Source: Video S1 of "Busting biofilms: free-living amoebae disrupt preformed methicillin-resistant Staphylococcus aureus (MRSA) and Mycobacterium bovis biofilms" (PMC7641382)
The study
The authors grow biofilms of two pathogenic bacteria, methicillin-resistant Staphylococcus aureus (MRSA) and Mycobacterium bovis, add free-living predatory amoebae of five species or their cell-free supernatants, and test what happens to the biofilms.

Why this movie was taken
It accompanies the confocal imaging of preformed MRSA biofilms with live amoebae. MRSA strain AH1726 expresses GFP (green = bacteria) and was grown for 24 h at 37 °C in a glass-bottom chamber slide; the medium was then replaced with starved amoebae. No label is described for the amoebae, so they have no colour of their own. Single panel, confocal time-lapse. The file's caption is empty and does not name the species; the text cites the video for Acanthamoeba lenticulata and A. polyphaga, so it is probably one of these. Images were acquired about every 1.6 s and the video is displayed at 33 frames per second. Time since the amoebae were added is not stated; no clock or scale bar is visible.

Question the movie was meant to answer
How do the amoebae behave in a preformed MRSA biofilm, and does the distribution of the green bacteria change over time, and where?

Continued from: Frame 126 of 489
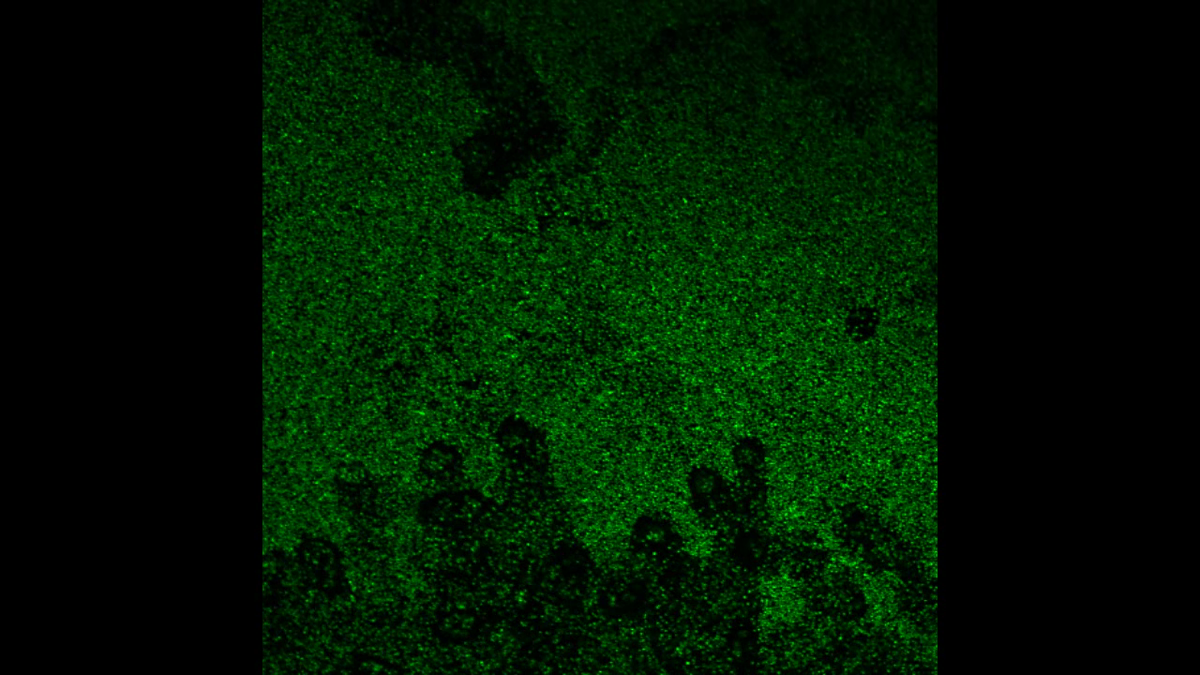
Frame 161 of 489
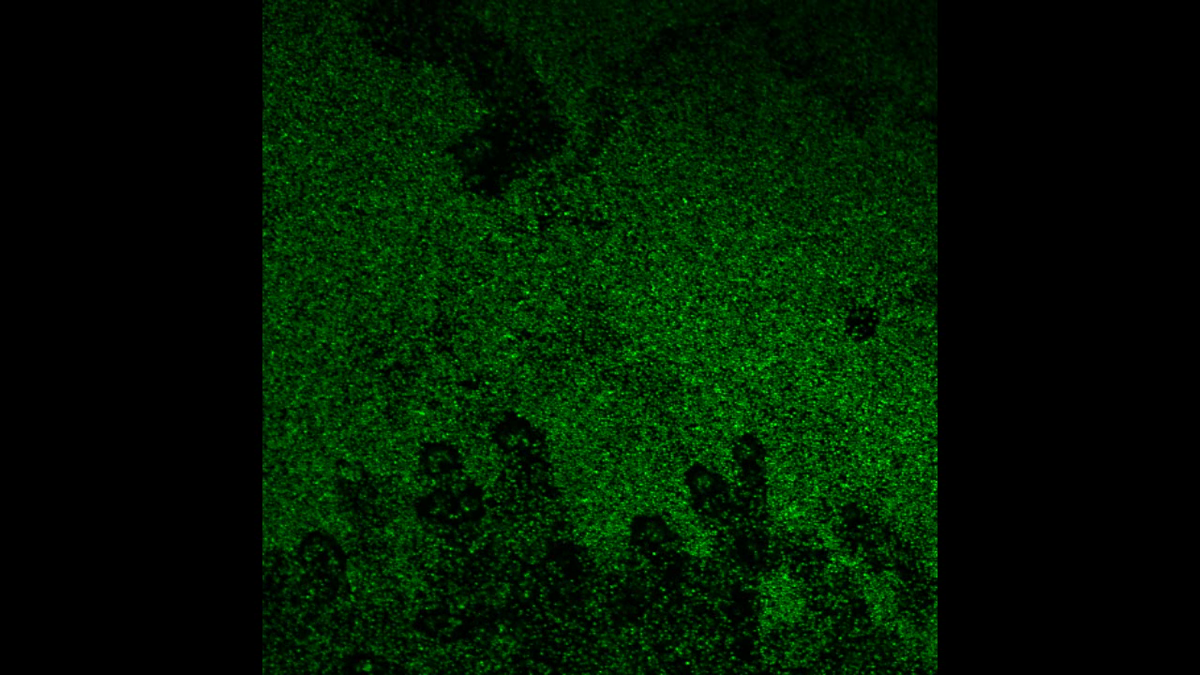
The amoebae behind the leading row rearrange far more than the front advances. Over about 56 s, the broad elliptical cell stays stretched along the front, roughly one and a half widths of the foremost cell in length, and its dark rim closes around GFP specks that gather into two groups with a dark band between them. Its lasting shape makes cytoskeletal remodelling a good explanation, and the grouped specks could be vacuoles set aside by the nucleus or another bacteria-free region. The near-end amoeba opens from a slanted oval into a dark arc around a speckled interior and nudges into the lawn, as if clear ectoplasm surrounds vacuole-rich endoplasm.

The foremost cell and the pair barely gain ground, while the lane head pushes a small bulge sideways without lengthening the lane. Two dark outlines deep in the thinned zone dissolve into scattered GFP. Those amoebae probably left the optical section, since MRSA could not regrow in a minute. Lawn GFP rises by about another tenth with its cocci in place, so the earlier dimming was largely reversible. The surviving islands, open lawn and lone gap persist, so net clearance remains undetectable.

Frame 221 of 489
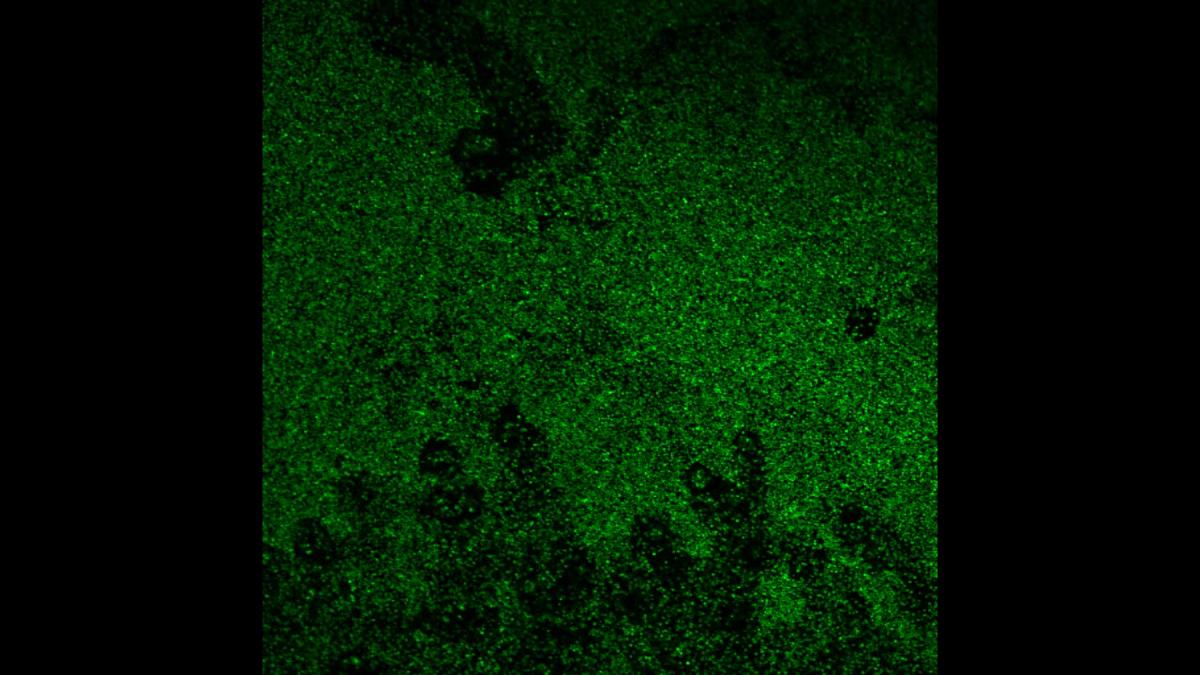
The amoebae keep contracting and probing in place, and over about 96 s only edge-scale changes reach the MRSA. The near-end amoeba closes from a broad arc into a rounded, speckled cell and goes on shrinking through the interval while its front edge gains slightly, so its rear is drawn up behind it, probably by actomyosin contraction. The foremost cell narrows toward the lawn and its tip gains a small fraction of a body width, as a thin pseudopod probing between matrix-held cocci would.

The lane-head cell shows a GFP-poor rim around internal specks from mid-interval onward, and it sits slightly further to the side without lengthening the lane. The pair's inner member also develops a tight ring around bright GFP. Vacuoles gathered in the endoplasm fit both patterns, but cocci above or below the cells could add signal. The elliptical cell behind the front keeps its length and its dark rim around specks.

The bacterial islands, open lawn and lone gap persist, and lawn GFP is back almost to its starting level, so bulk clearance must take longer than minutes.

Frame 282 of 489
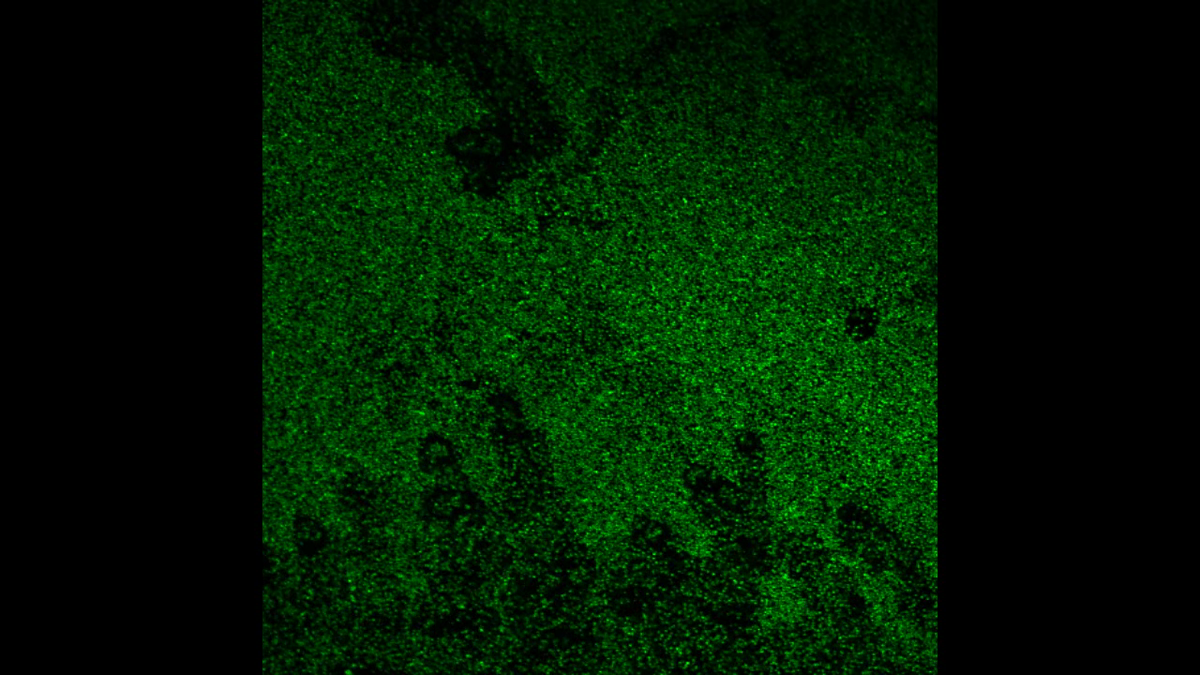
The foremost amoeba now makes real headway, crawling into intact MRSA lawn by roughly a third to half of its body width over about 98 s. Its leading edge gains ground gradually, and its specked interior gives way to a darker front, as expected if actin-driven protrusion is followed by the cell body. The place it vacates holds scattered GFP and joins the thinned strip behind it. This is the first direct support for these strips being amoeba tracks, and the leftover signal suggests incomplete removal or bacteria above or below the cell. Whether the cocci ahead were swallowed or pushed aside remains unresolved.

Other amoebae mainly remodel: the foremost cell's neighbour forms a dark rim around central GFP, the pair's inner member loses its tight ring, and the flank cell's silhouette broadens. The lane head bulges slightly sideways. Lawn away from amoebae, surviving islands and the lone gap persist, so MRSA redistribution remains local to contact.

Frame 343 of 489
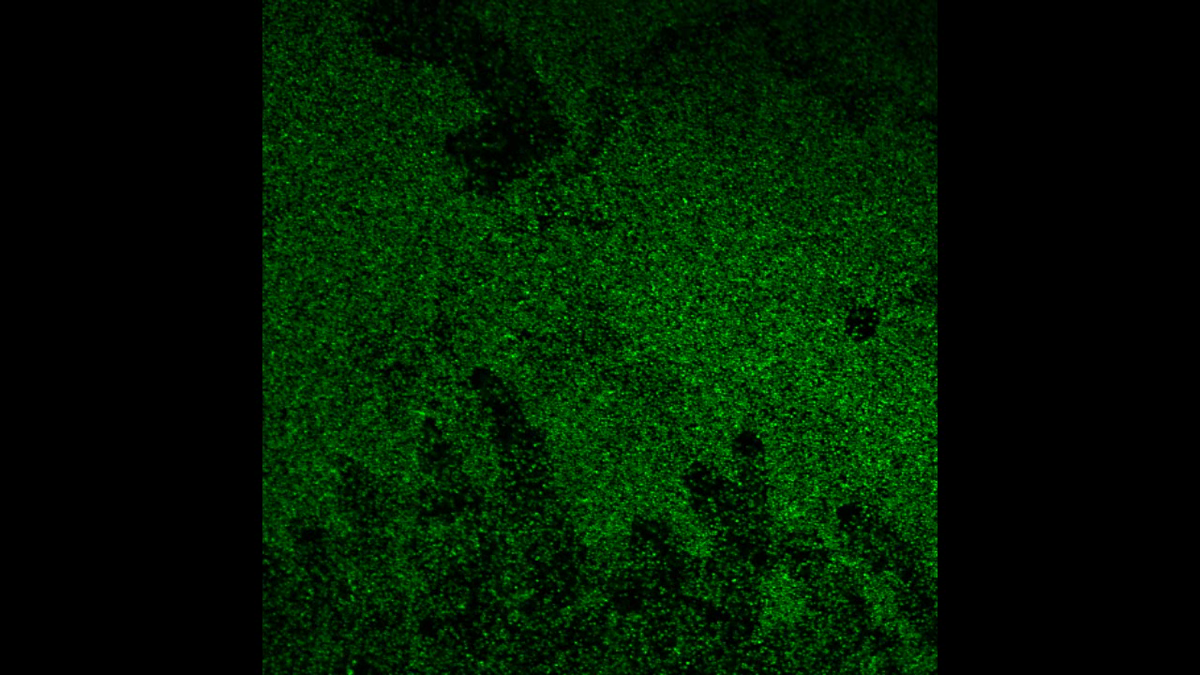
The foremost amoeba keeps invading the MRSA lawn, its leading edge advancing about three quarters of a body width over about 98 s. Its front curves toward a small GFP-poor spot and merges with it around mid-interval. That spot has sat unmoved in the lawn since the first frame, so it is an old gap rather than part of this cell, and a little of the gain crosses thin ground. The cell ends as a narrow, nearly GFP-free cap leading a speckled strip, as expected for clear ectoplasm pushed forward by actin. Some GFP just behind the cap moves forward with it while the cocci ahead stay still until the edge reaches them. The amoeba therefore probably carries or drags bacteria along, with uptake unresolved.

The foremost cell's neighbour, until now almost static, loses its ring and from mid-interval draws out toward the lawn by about a third of a body width, ending in a small dark tip. The pair's tip cell develops a rounded, darker cap with little gain, and the lane-head cell loses its ringed outline. Deep in the thinned zone, GFP-rich streaks gather, which could be loose biofilm pulled together by amoebae. Lawn cocci and the lone gap look unchanged, so new MRSA loss remains confined to amoeba contact.

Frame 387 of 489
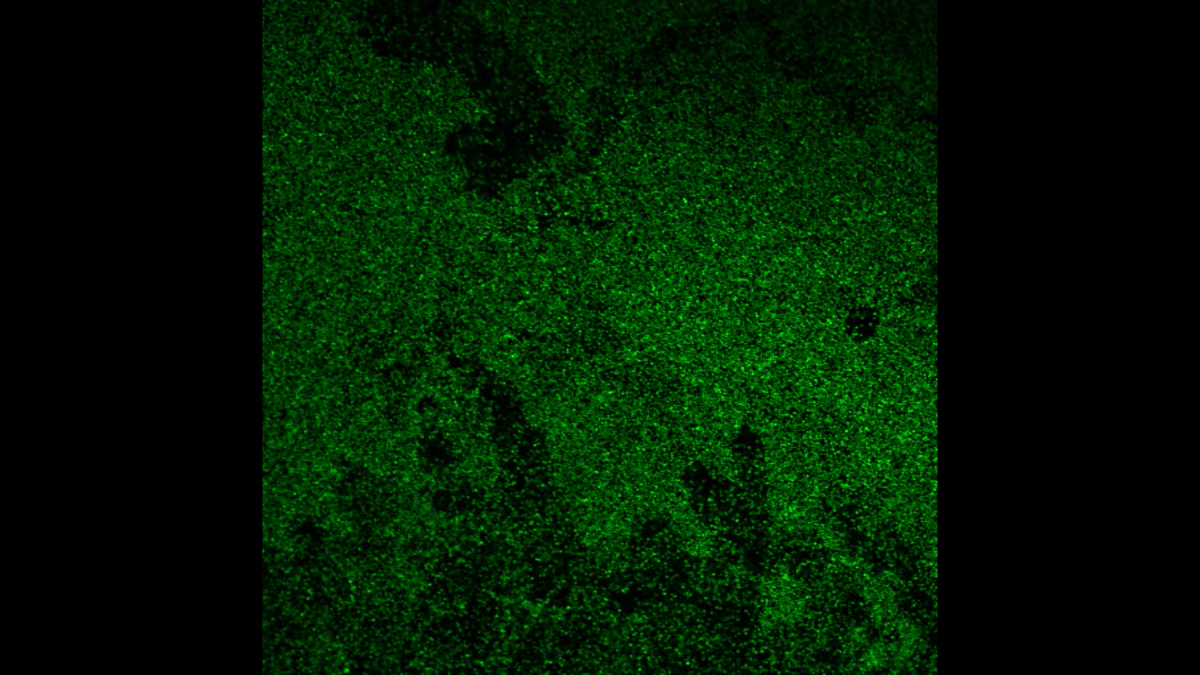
The foremost amoeba keeps advancing at an unchanged pace but narrows from a broad cap to a thin tip. Over about 70 s, its leading edge gains about half a body width without a pause or retreat. Scattered GFP behind the tip moves forward with it, so that signal is probably bacteria inside or dragged by the cell, not lawn closing over a withdrawn pseudopod. Elsewhere, moving Acanthamoeba form thin, actin-containing projections called acanthopodia (PMC4173000), which would fit a tip working between matrix-held cocci.

The foremost cell's neighbour does the same beside it: its body darkens while a small GFP-poor spot leads it into the lawn by about half a body width. The elliptical cell behind them shrinks to a small dark remnant, and the amoeba at the front's end nearest the lone gap fades by mid-interval, leaving speckled GFP. Both cells probably left the optical section, so a dark silhouette does not by itself mean killed MRSA.

In the thinned zone, GFP-rich streaks merge into a clump, and a larger GFP-rich mass enters from the margin below the islands. Non-motile cocci cannot do this alone; amoebae may be moving loosened biofilm. The lane keeps its length, and open lawn, islands and lone gap persist.

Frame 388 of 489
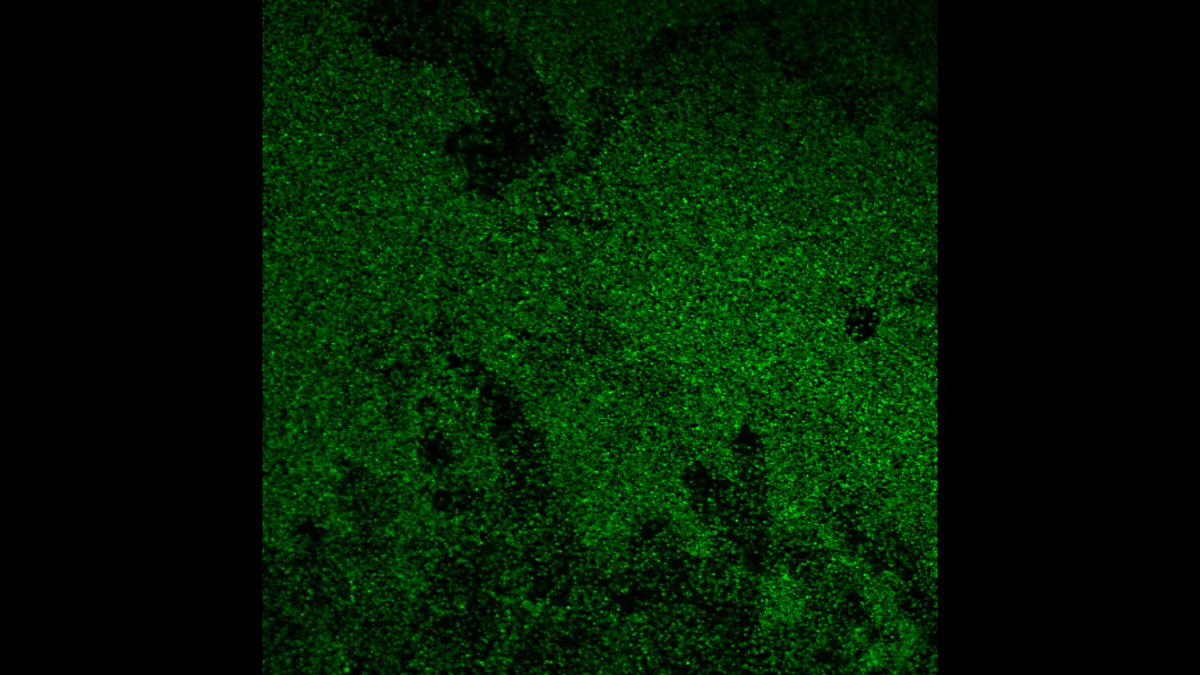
Neither the amoebae nor the MRSA rearranges in this single step of about 1.6 s. The narrow tips at the front keep their reach into the lawn and the lane keeps its length, so the actin-driven probing I proposed is too slow to resolve over this interval. Faint GFP differences within and behind the front are no larger than earlier frame-to-frame flicker and do not show engulfment.

The central open lawn gets about 3% brighter, most strongly on the side away from the front, while its bright points stay in place, as expected for non-motile cocci held in matrix. Bacteria do not gain signal this fast, so focus or illumination has changed slightly. The lone gap also keeps its outline and the same specks, so it still looks more like a cyst or an original hole than a feeding trophozoite.

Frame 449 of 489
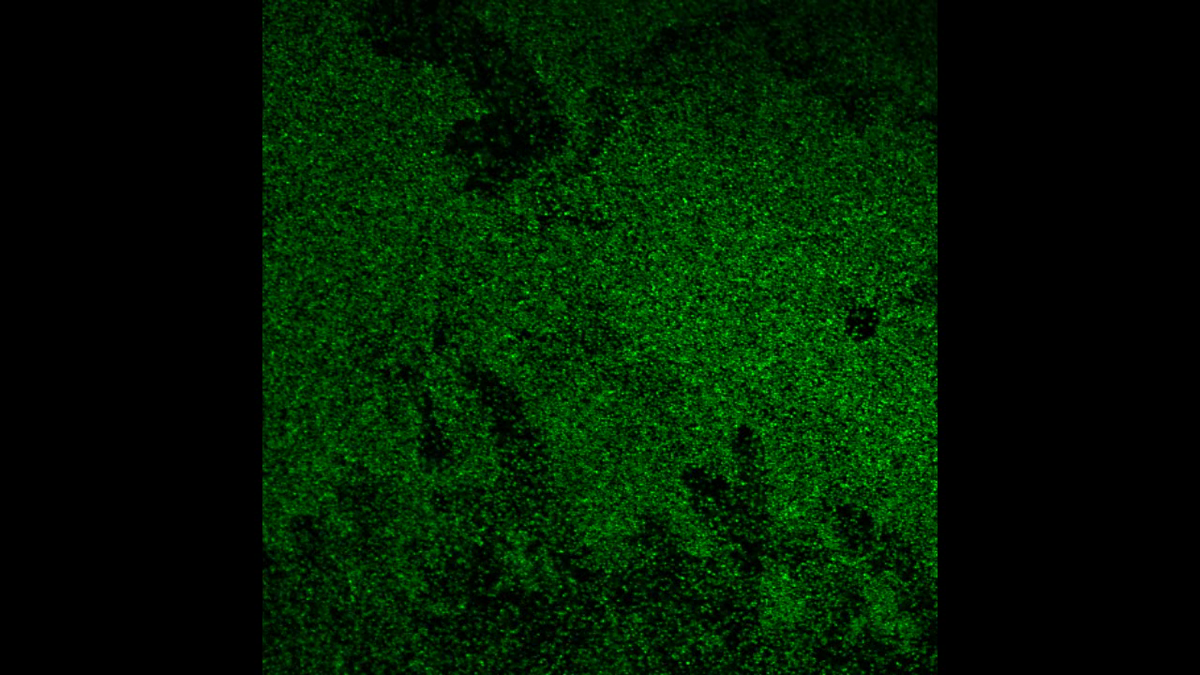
Two neighbouring amoebae now push thin processes into the lawn side by side while their bodies stay put, and in the thinned zone MRSA is moved rather than only lost. Over about 98 s, the foremost amoeba's narrow tip becomes a distinct GFP-poor spot that creeps steadily forward by roughly half a body width. Its neighbour, the dark rounded cell beside it, sends a thin projection lawnward from the first third onward, led by a spot of its own that gains about three quarters of a body width. Each spot continues the path of its own cell's leading edge, and GFP between spot and body moves forward with it, so each is probably a pseudopod tip with bacteria carried or dragged behind.

Deep in the thinned zone, a GFP-rich clump shifts about a body width toward the front, mostly in the second quarter to half of the interval. The larger GFP-rich mass below the islands spreads further in, then fades within the first half. Amoebae may be pushing or carrying loosened biofilm, although clumps rising into view would look similar.

The amoeba at the front's end nearest the lone gap reappears as a dark outline, supporting height change. The pair's tip cell narrows as GFP returns around it. The lane does not lengthen, and the open lawn and lone gap persist.

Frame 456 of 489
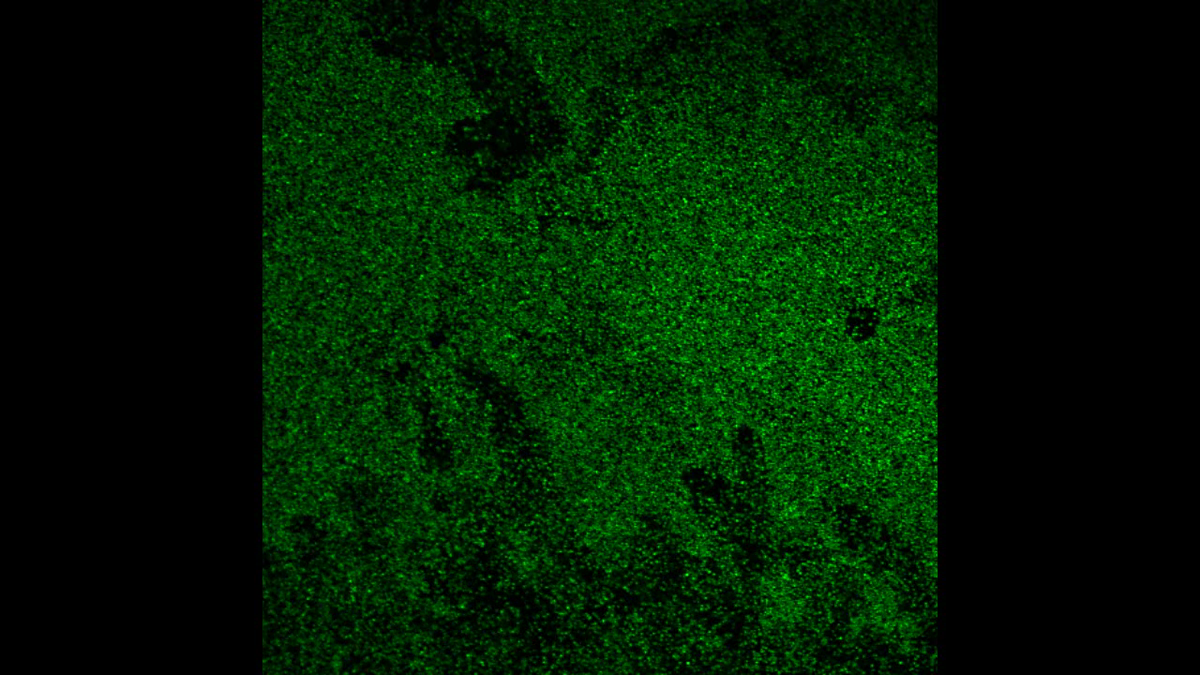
The amoebae adjust their thin processes with almost no resolvable gain in about 11 s, and the MRSA lawn stays fixed. The GFP-poor spots ahead of the foremost amoeba and its neighbour both become more compact and rounded. Any creep is under a fifth of a body width, as expected at the pace of the previous minute and a half, so this need not be a pause. The neighbour keeps its body, while GFP specks interrupt its lawnward projection. The process may be thinning or tilting out of the optical section, but it has not withdrawn, since its leading spot keeps its reach.

The pair's tip cell shows a clearer GFP-poor margin around internal specks, consistent with vacuoles in the endoplasm, though cocci above or below could contribute. The GFP-rich clump in the thinned zone stays near its new position, giving no further sign of transport. Open-lawn cocci and the lone gap hold their patterns, so no clearance away from amoebae is resolved.

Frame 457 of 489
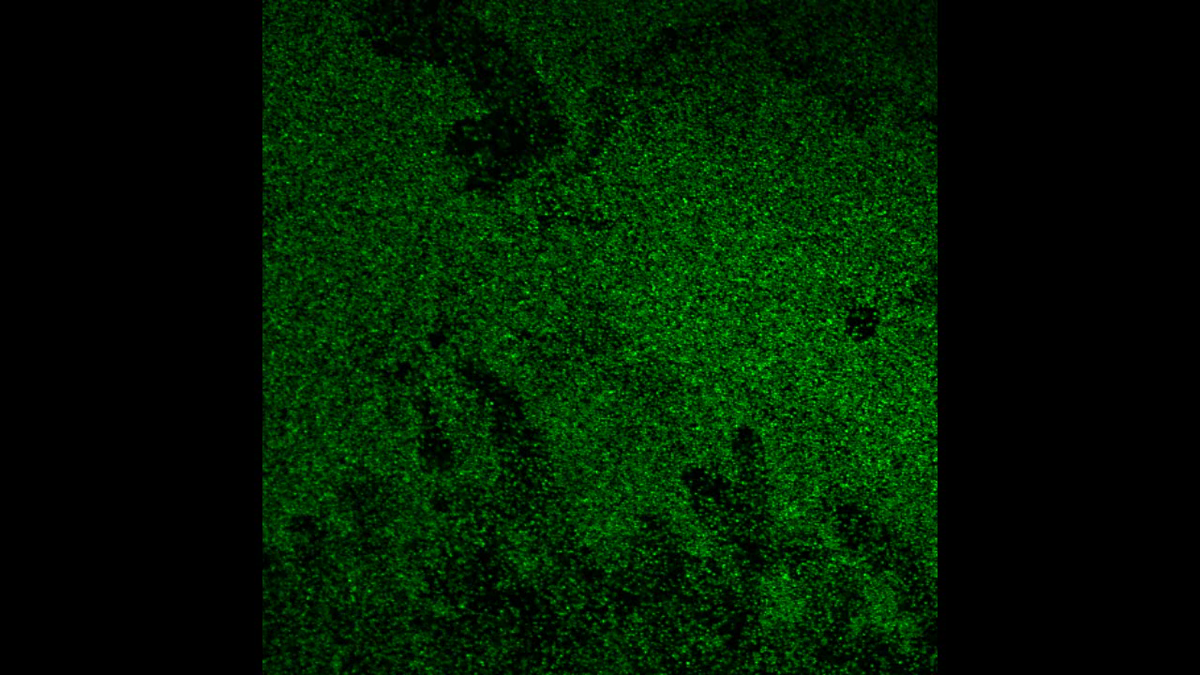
Neither the amoebae nor the MRSA rearranges visibly in this single step of about 1.6 s. The GFP-poor spot ahead of the foremost amoeba stays compact and separate from the body, its neighbour still has an interrupted lawnward projection, and the pair and lane head hold their outlines. Amoeboid probing at the pace seen earlier, about half a body width in 98 s, would move a tip too little to resolve here.

The largest difference is a dimming of the lawn furthest from the front, by up to about a tenth in the far corner and not at all around the amoebae. The brighter cocci there keep their positions and the lone gap keeps its outline and internal specks, so the bacteria have not been displaced. Killing or dispersal would hardly act in one step, and least of all where no amoeba silhouette is near; a slight change of focus or illumination across the field is more likely. This interval therefore adds no evidence of engulfment or of clearance at a distance.

